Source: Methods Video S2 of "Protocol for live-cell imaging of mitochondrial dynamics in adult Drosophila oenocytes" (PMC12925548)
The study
The authors describe how to open the abdomen of adult female Drosophila, mount the cuticle with its attached oenocytes (hepatocyte-like cells) under a coverslip in Schneider's medium, and film mitochondria by confocal microscopy.

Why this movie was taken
It is the paraquat condition; a companion movie shows untreated tissue. Paraquat is a chemical used to cause oxidative stress. PromE-GeneSwitch-GAL4 drives UAS-mitoGFP in oenocytes after 3 days on RU486 food; green marks mitochondria. Single panel, single focal plane, 40× objective with extra zoom, one image every 2 min for 90 min (46 frames). The protocol adds paraquat at the dish edge after 12 min of baseline (final 300 µM), although the video legend says "paraquat feeding"; no addition time is marked in the frames. Displayed images were smoothed with a Gaussian filter. Scale bar 5 µm; no printed clock.

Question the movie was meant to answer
Does the shape, number or arrangement of mitochondria change during imaging with paraquat, and if so, how and when?

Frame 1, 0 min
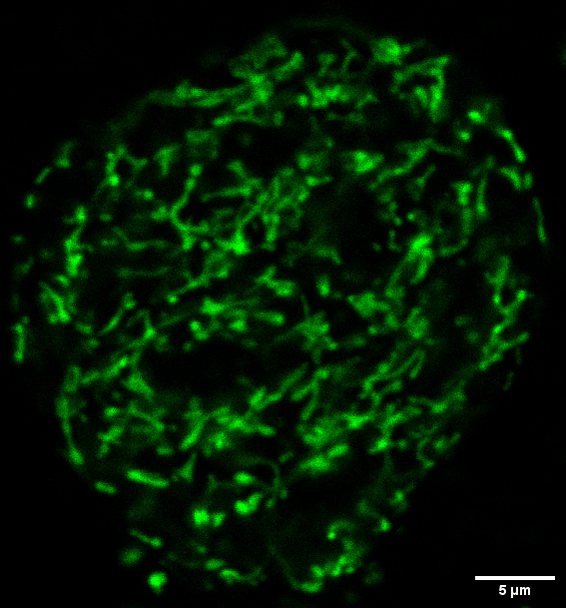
An oenocyte, a hepatocyte-like cell of the fly abdomen that handles lipids and makes cuticular hydrocarbons, fills most of the field, roughly 32 by 38 µm. MitoGFP marks its mitochondria, so it reports their shape and position but not directly their membrane potential or ROS output. In flies generally, mitochondrial shape reflects a balance between fusion, by Marf on the outer membrane and Opa1 on the inner [PMC8880953], and fission by Drp1 [PMC8948191], while motors and the cytoskeleton position the organelles. Paraquat takes electrons from the respiratory chain and passes them to oxygen, making superoxide. The experiment asks whether that stress tips the balance, for instance toward fragmentation.

By the protocol this is baseline, before the drug, though the legend's "feeding" leaves earlier exposure possible. The cell holds a mixed population of about 250 separate profiles in this plane: rods and curved or branched tubules, some several micrometres long, run through the interior, with shorter pieces and dots among them and along the cell margin. Some dots are probably tubules cut across by the single focal plane, and some apparent branches may be overlaps. The mitochondria leave gaps, probably occupied by the nucleus, lipid droplets or other organelles, none of which is labelled. Fission and fusion cannot be judged from one frame.

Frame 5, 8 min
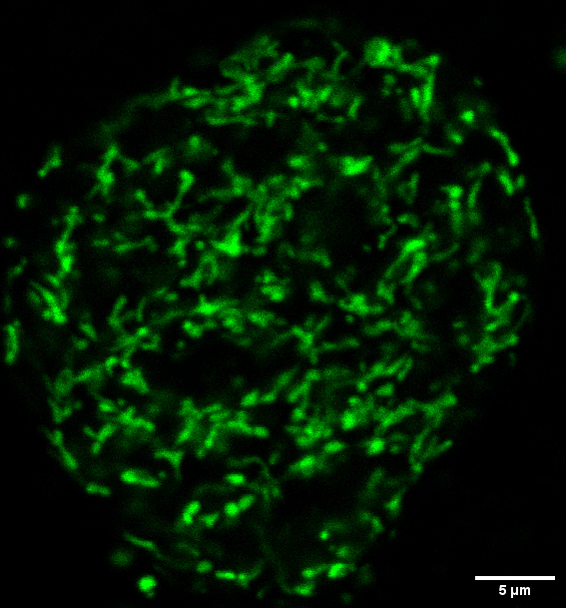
The oenocyte's mitochondria are already remodelling locally, before the protocol's 12 min drug addition, while the cell keeps its overall layout. The large mitochondria-free region stays open and most tubules bordering it remain recognisable, so the organelles jostle within about a micrometre or two rather than travelling across the cell. Cytoskeletal tethering and crowding by other organelles probably hold them there. This may be ordinary turnover, but the untreated companion cell barely changes over the same minutes, so earlier exposure, handling or a different preparation could already set this cell apart.

Individual shapes change within a single 2 min step. Above the gap, a short rod pair first shows a thin tail, then compacts, looks ring-like at 6 min and is a lumpy cluster by 8 min. Nearby, a slender curved tubule that seems to link two neighbours at 6 min is interrupted at 8 min. That could be Drp1-driven fission, but a tubule tilting out of the single focal plane would look the same, as probably happened to the faint strands that disappear. Tubules, branches and dots still coexist, with no clear shift toward fragmentation.

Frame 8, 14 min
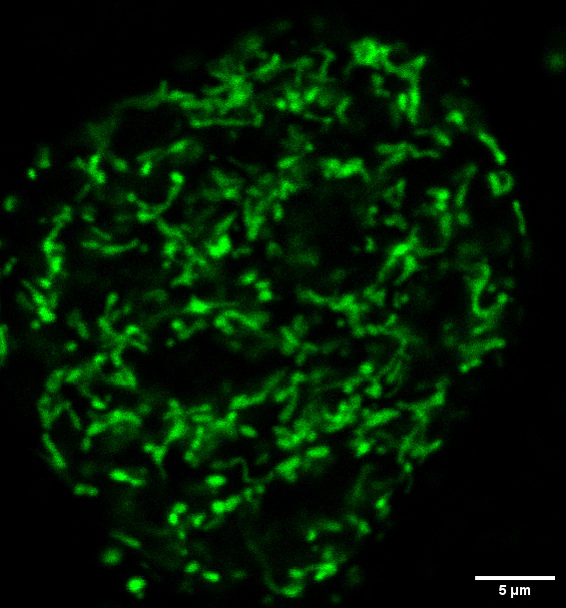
The oenocyte's mitochondria keep exchanging shapes in both directions, and the cell remains largely tubular, with profiles on average at most about a tenth shorter than at the start. Above the mitochondria-free region, the lumpy cluster resolves into separate dots by 10 min and stays that way, while a neighbouring loop opens into a branched, crossing arrangement. Below it, short pieces consolidate into an arched tubule about 3-4 µm long. One rod tip nearby looks detached at 10 min, continuous at 12 min and detached again at 14 min. That could be brief contact and separation, or tilting through the focal plane.

By the protocol, paraquat arrives around 12 min. Between 12 and 14 min the whole cell shifts together by nearly half a micrometre, the largest step so far, probably from tissue movement, perhaps caused by the addition; a small focus change could therefore mimic some remodelling. A small ring also appears at the cell margin. In other cells, ring-shaped mitochondria can accompany oxidative stress, but a ring-like shape was already present at 6 min, so this one is not evidence of a drug response. The slight shortening began before 12 min, so it cannot be a response to drug added then.

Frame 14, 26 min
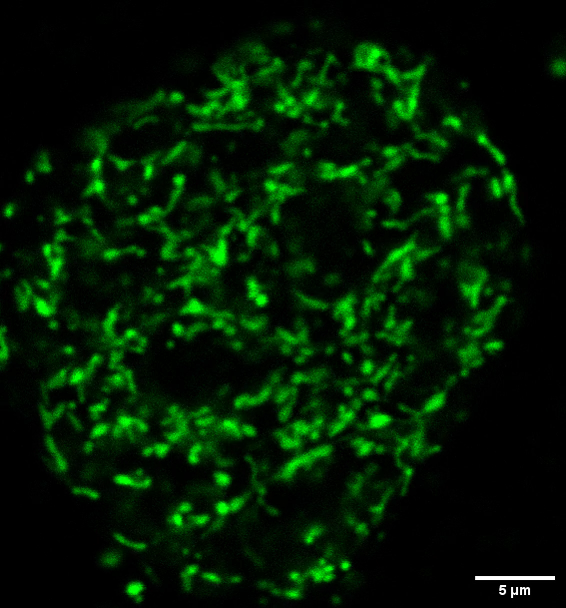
The oenocyte's mitochondria are becoming shorter overall, although some still lengthen: by about 14 min after the protocol's drug addition, the average profile is roughly a tenth to a fifth shorter than at the start. The change continues the slight decline already present before the addition, without a jump, so its timing does not single out paraquat. Shortening is clearest at the upper edge of the mitochondria-free region. A swollen mitochondrion with long thin tails loses their visible length over several frames and ends as a compact triangular body, while the arched tubule beside it becomes a row of short lumps. The stepwise change fits retraction or Drp1-driven constriction, though loss of the tails from the focal plane remains possible.

Lower in the cell, two neighbouring pieces become one continuous rod about 3-4 µm long, a candidate for Marf- and Opa1-mediated fusion, or simply end-to-end alignment. The ring at the cell margin opens by 18 min; its inner side is left as a short rod, while its outer side joins or aligns with the next marginal rod as a strand about 4 µm long. That weakens the ring as a sign of oxidative damage. Long tubules persist elsewhere. Superoxide could already be rising, but mitoGFP would not report it.

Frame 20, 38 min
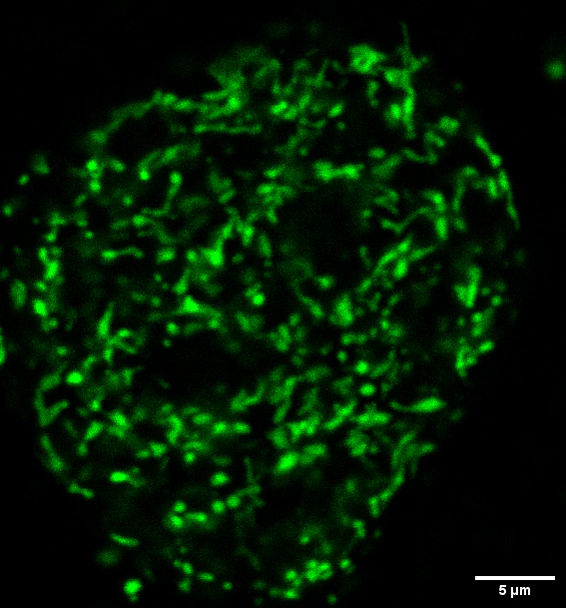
The oenocyte's mitochondria still divide and extend side by side, but the balance is tipping toward shorter pieces: about 26 min after the protocol's drug addition, the average profile is about a quarter shorter than at the start, and separate profiles are more numerous. The rod in the lower cell that looked newly fused at 26 min stays whole until about 30 min, then narrows and separates by 32-34 min into a compact lump and a fainter partner that remain apart. Drp1-driven fission would fit, but so would two organelles that had only lain end to end, which weakens the earlier fusion reading. Right of the mitochondria-free region, short pieces and rounded dots become more distinct, but many were already present.

Elsewhere mitochondria lengthen. Pieces along the upper-left margin line up into a nearly continuous strand several micrometres long by about 32 min, and a thin tubule projects roughly 2.5 µm outward from the upper margin at 36-38 min, perhaps pulled by motors along microtubules. Slight focus drift could contribute to both. If real, these extensions mean that shortening is not uniform, and they leave fusion possible.

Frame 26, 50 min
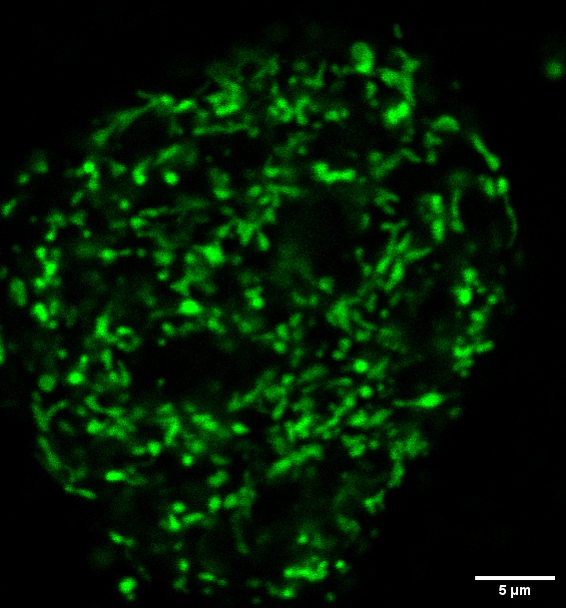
About 38 min after the protocol's drug addition, the oenocyte still holds a mixed network, but its mitochondria have shortened in every part of the cell: profiles are on average a fifth to a third shorter than at the start, and more of them are round. At the lower edge of the mitochondria-free region, a compact mitochondrion has a thin bridge of about 1.5 µm to the cluster beside it at 40-42 min, but the bridge is gone by 44 min. This could be a brief tether, failed fusion or scission, or a strand crossing the focal plane. Across the gap, the triangular body loses its remaining tail and becomes oval. The outward projection at the upper margin separates by 44-46 min into a detached tip about 1 µm long, while its base curls into a small hook. A neighbouring mitochondrion becomes a smooth, round body, perhaps through swelling.

Extension or joining continues: two adjacent pieces in the lower cell become one rod about 3 µm long by 50 min, a possible fusion, and other tubules persist. Rounding is a possible stress response. It need not mean lost membrane potential: in neural cells, hydrogen peroxide produces Drp1-dependent spherical mitochondria that are hyperpolarised [PMC5320486]. MitoGFP cannot show which state applies here.

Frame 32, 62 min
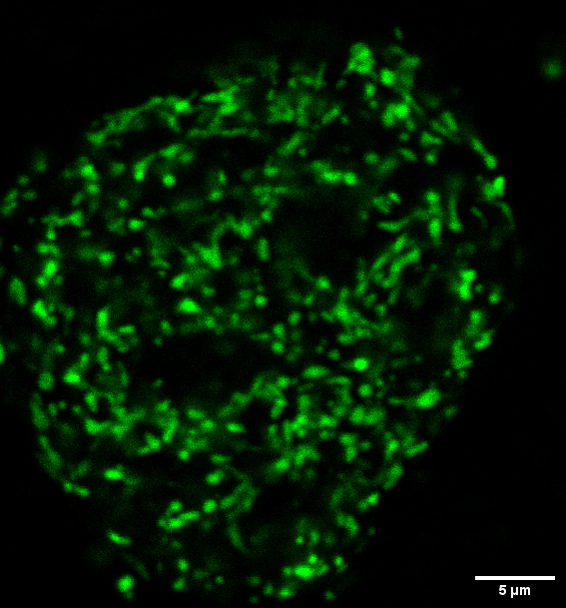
The oenocyte is still remodelling its mitochondria in both directions, but losses of length outweigh gains: about 50 min after the protocol's drug addition, the average profile is about a third shorter than at the start, and fewer long tubules remain. The lower-cell rod that looked newly fused at 50 min turns lumpy from about 56 min and is separate short bodies by 62 min. This fits Drp1-driven fission, or pieces that were only aligned. Above the mitochondria-free region, a compact clump also resolves into round dots.

Over the same interval, the body near that clump gains an arched tubular connection to its upper neighbour by about 52 min and keeps it, and a bent tubule about 3 µm long forms farther toward the opposite margin, so joining or extension has not stopped. The smooth, round body at the upper margin becomes knobbly, making irreversible swelling there less likely. Beside the gap, mitochondria outline a 2-3 µm space from about 56 min, perhaps around an unlabelled lipid droplet, though a slight focus change could expose the same arrangement.

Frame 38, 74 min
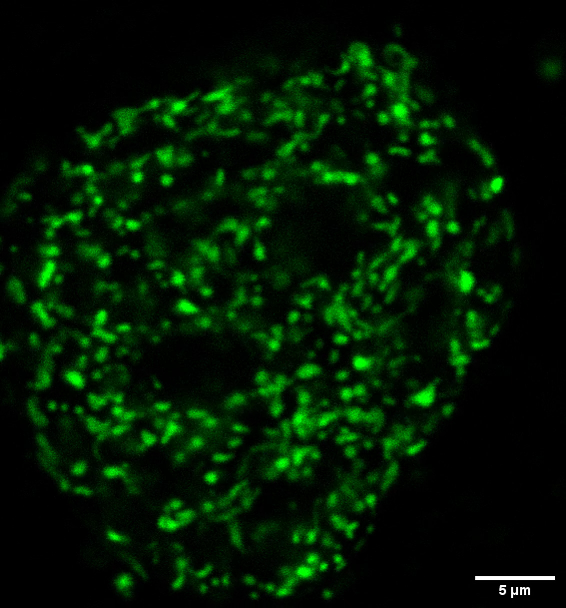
The oenocyte now holds mainly short and rounded mitochondria: about 62 min after the protocol's drug addition, the average profile is about 40% shorter than at the start and separate profiles are roughly a third more numerous, so the balance has moved to fragmentation across the cell. The nearly continuous strand along the upper-left margin has thickened and constricted into clumps, some still joined by thin necks, and the chain at the lower edge of the mitochondria-free region breaks into pieces over several frames. Toward the opposite margin, a straight tubule about 3 µm long persists until about 68 min, then gives way to a round body and faint haze, and the nearby marginal strand is replaced by a bright round body. Drp1-driven fission, or retraction in these last cases, would fit, though loss of focus could explain the fading. The arched connection seen at 62 min is also interrupted.

Joining or extension continues: two rods near the upper margin now form one diagonal tubule, and a thin curved strand appears in the lower cell by 72-74 min. Fusion therefore does not look abolished. Cumulative imaging light or explant stress could also cause the shift, and imaging light alone can alter mitochondrial shape [PMC11853634], so this cell alone cannot assign it to paraquat.

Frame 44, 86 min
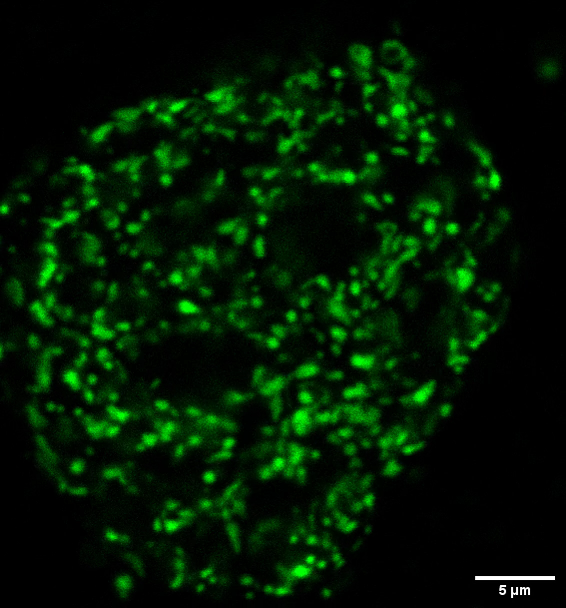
About 74 min after the protocol's drug addition, the oenocyte's mitochondria are mostly short, averaging a little over half their starting length, and shortening is slowing. They do not collapse into uniform fragments. The diagonal tubule near the upper margin is now interrupted. The thin curved strand in the lower cell disappears by about 80 min, so neither supports lasting fusion. A beaded chain nearby lines up around 82 min, then reads as separate dots by 84-86 min, which could be scission or only brief alignment. The slowing may mean that fission and fusion are reaching a new balance, or that few long tubules remain to be divided.

Joining remains plausible: below the mitochondria-free region's far end, two neighbouring round bodies become one short rod by 84-86 min, and adjacent lumps form a branched body with a stem that persists. At the upper margin, the hook, already curled nearly shut, closes into a ring about 1.5 µm across. It may be a mitochondrion curling on itself, perhaps under oxidative stress, or wrapping an unlabelled droplet. Rings seen earlier make it weak evidence for a paraquat effect.

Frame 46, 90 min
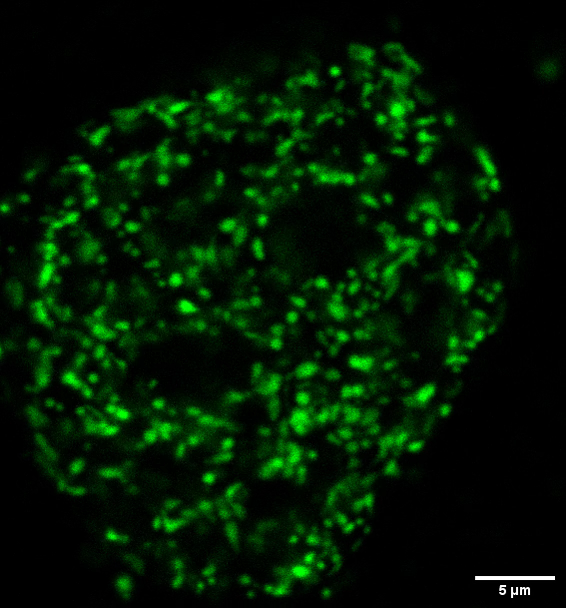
The oenocyte ends with mostly short, rounded mitochondria, about 78 min after the protocol's drug addition. Individual organelles still change in both directions, but the average profile stays close to its length at 86 min. At the lower edge of the mitochondria-free region, a hooked mitochondrion loses its thin tail by 88 min and is a round body by 90 min, fitting retraction or scission. Beside the gap, neighbouring tubules meet in a branched body, by fusion or overlap. The short rod that looked newly joined at 86 min appears divided again at 90 min, showing how easily brief contact, tilt or focus change can mimic fission and fusion. The ring at the upper margin flattens and elongates by 90 min, so it was not a stable, swollen end state.

Overall, the cell has fragmented substantially: profiles are a little over half as long on average as at the start and roughly 20-40% more numerous, and only a few reach 3 µm. The change was gradual and cell-wide, without a sharp onset after the presumed addition. Attributing it to paraquat would need measurements across several treated and untreated cells.

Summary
The oenocyte shapes its mitochondria through fusion (Marf, Opa1), Drp1-driven fission and transport, and paraquat can burden this system by generating superoxide. MitoGFP reports only mitochondrial shape and position. At 0 min the cell holds many curved and branched tubules several micrometres long among shorter pieces, and at 14 min, just after the protocol's drug addition, it is still largely tubular. Individual mitochondria then change in both directions: the lower-cell rod appears to join around 26 min, separate by 32-34 min, re-form by 50 min and break up by 62 min. Some of these events may instead be contact, tilt or focus change.

Beneath this exchange runs a net trend. In all parts of the cell the mitochondria shorten: the average profile in the plane falls from about 1.3 µm to 1.1 µm by 26 min, 0.95 µm by 50 min, 0.75 µm by 74 min and 0.7 µm by 90 min, with the decline slowing after about 70 min. Mitochondria remain spread through the cell and still surround its main mitochondria-free regions, so they fragment without collapsing into a central cluster.

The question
Yes for shape and number: average length nearly halves, separate profiles rise from about 250 to 325, and profiles longer than 3 µm fall from more than 20 to about 4. The arrangement changes little. The untreated companion cell keeps its average length and profile number over the same 90 min. Total signal ends within a few per cent of its start, so bleaching is a poor explanation, although one plane can cut tubules into dots and slow focus drift could contribute.

The timing is gradual, without a step at 12 min, and slight shortening may begin before it. The authors place fragmentation 30-60 min after addition; shortening is well under way by then, but starts earlier. The companion is also not a close match: its mitochondria are almost motionless, whereas this cell's were remodelling from the first frames. Fragmentation is therefore clear here and fits a paraquat effect, but one cell with uncertain drug timing cannot exclude earlier exposure, light or explant stress. Matched cells, some given vehicle, would be needed.

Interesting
1. Some mitochondria resist shortening. Rods along the cell margin and one beside a mitochondria-free region remain recognisable from 14 to 90 min, though the pieces may not be identical throughout. Tethering to the cortex or other organelles could protect them. Confidence is moderate; z-stacks with photoactivatable mitoGFP and membrane or ER markers would test this.

2. Ring-like mitochondria come and go, at 6 and 14 min and at the upper margin, where the base of a lost projection curls into a hook from about 46 min, is nearly closed by 74 min and later flattens. They may curl reversibly or wrap lipid droplets. Confidence is low; a droplet dye, z-stacks and a membrane-potential dye would distinguish these.

3. Mitochondria shorten but stay dispersed: their share at each depth from the cell margin hardly changes. Fission-fusion balance can apparently shift while positioning persists. Confidence is high for the pattern in this plane and low for the mechanism. Drp1 knockdown should preserve tubules if fission drives it, while microtubule depolymerisation would test what holds the distribution.

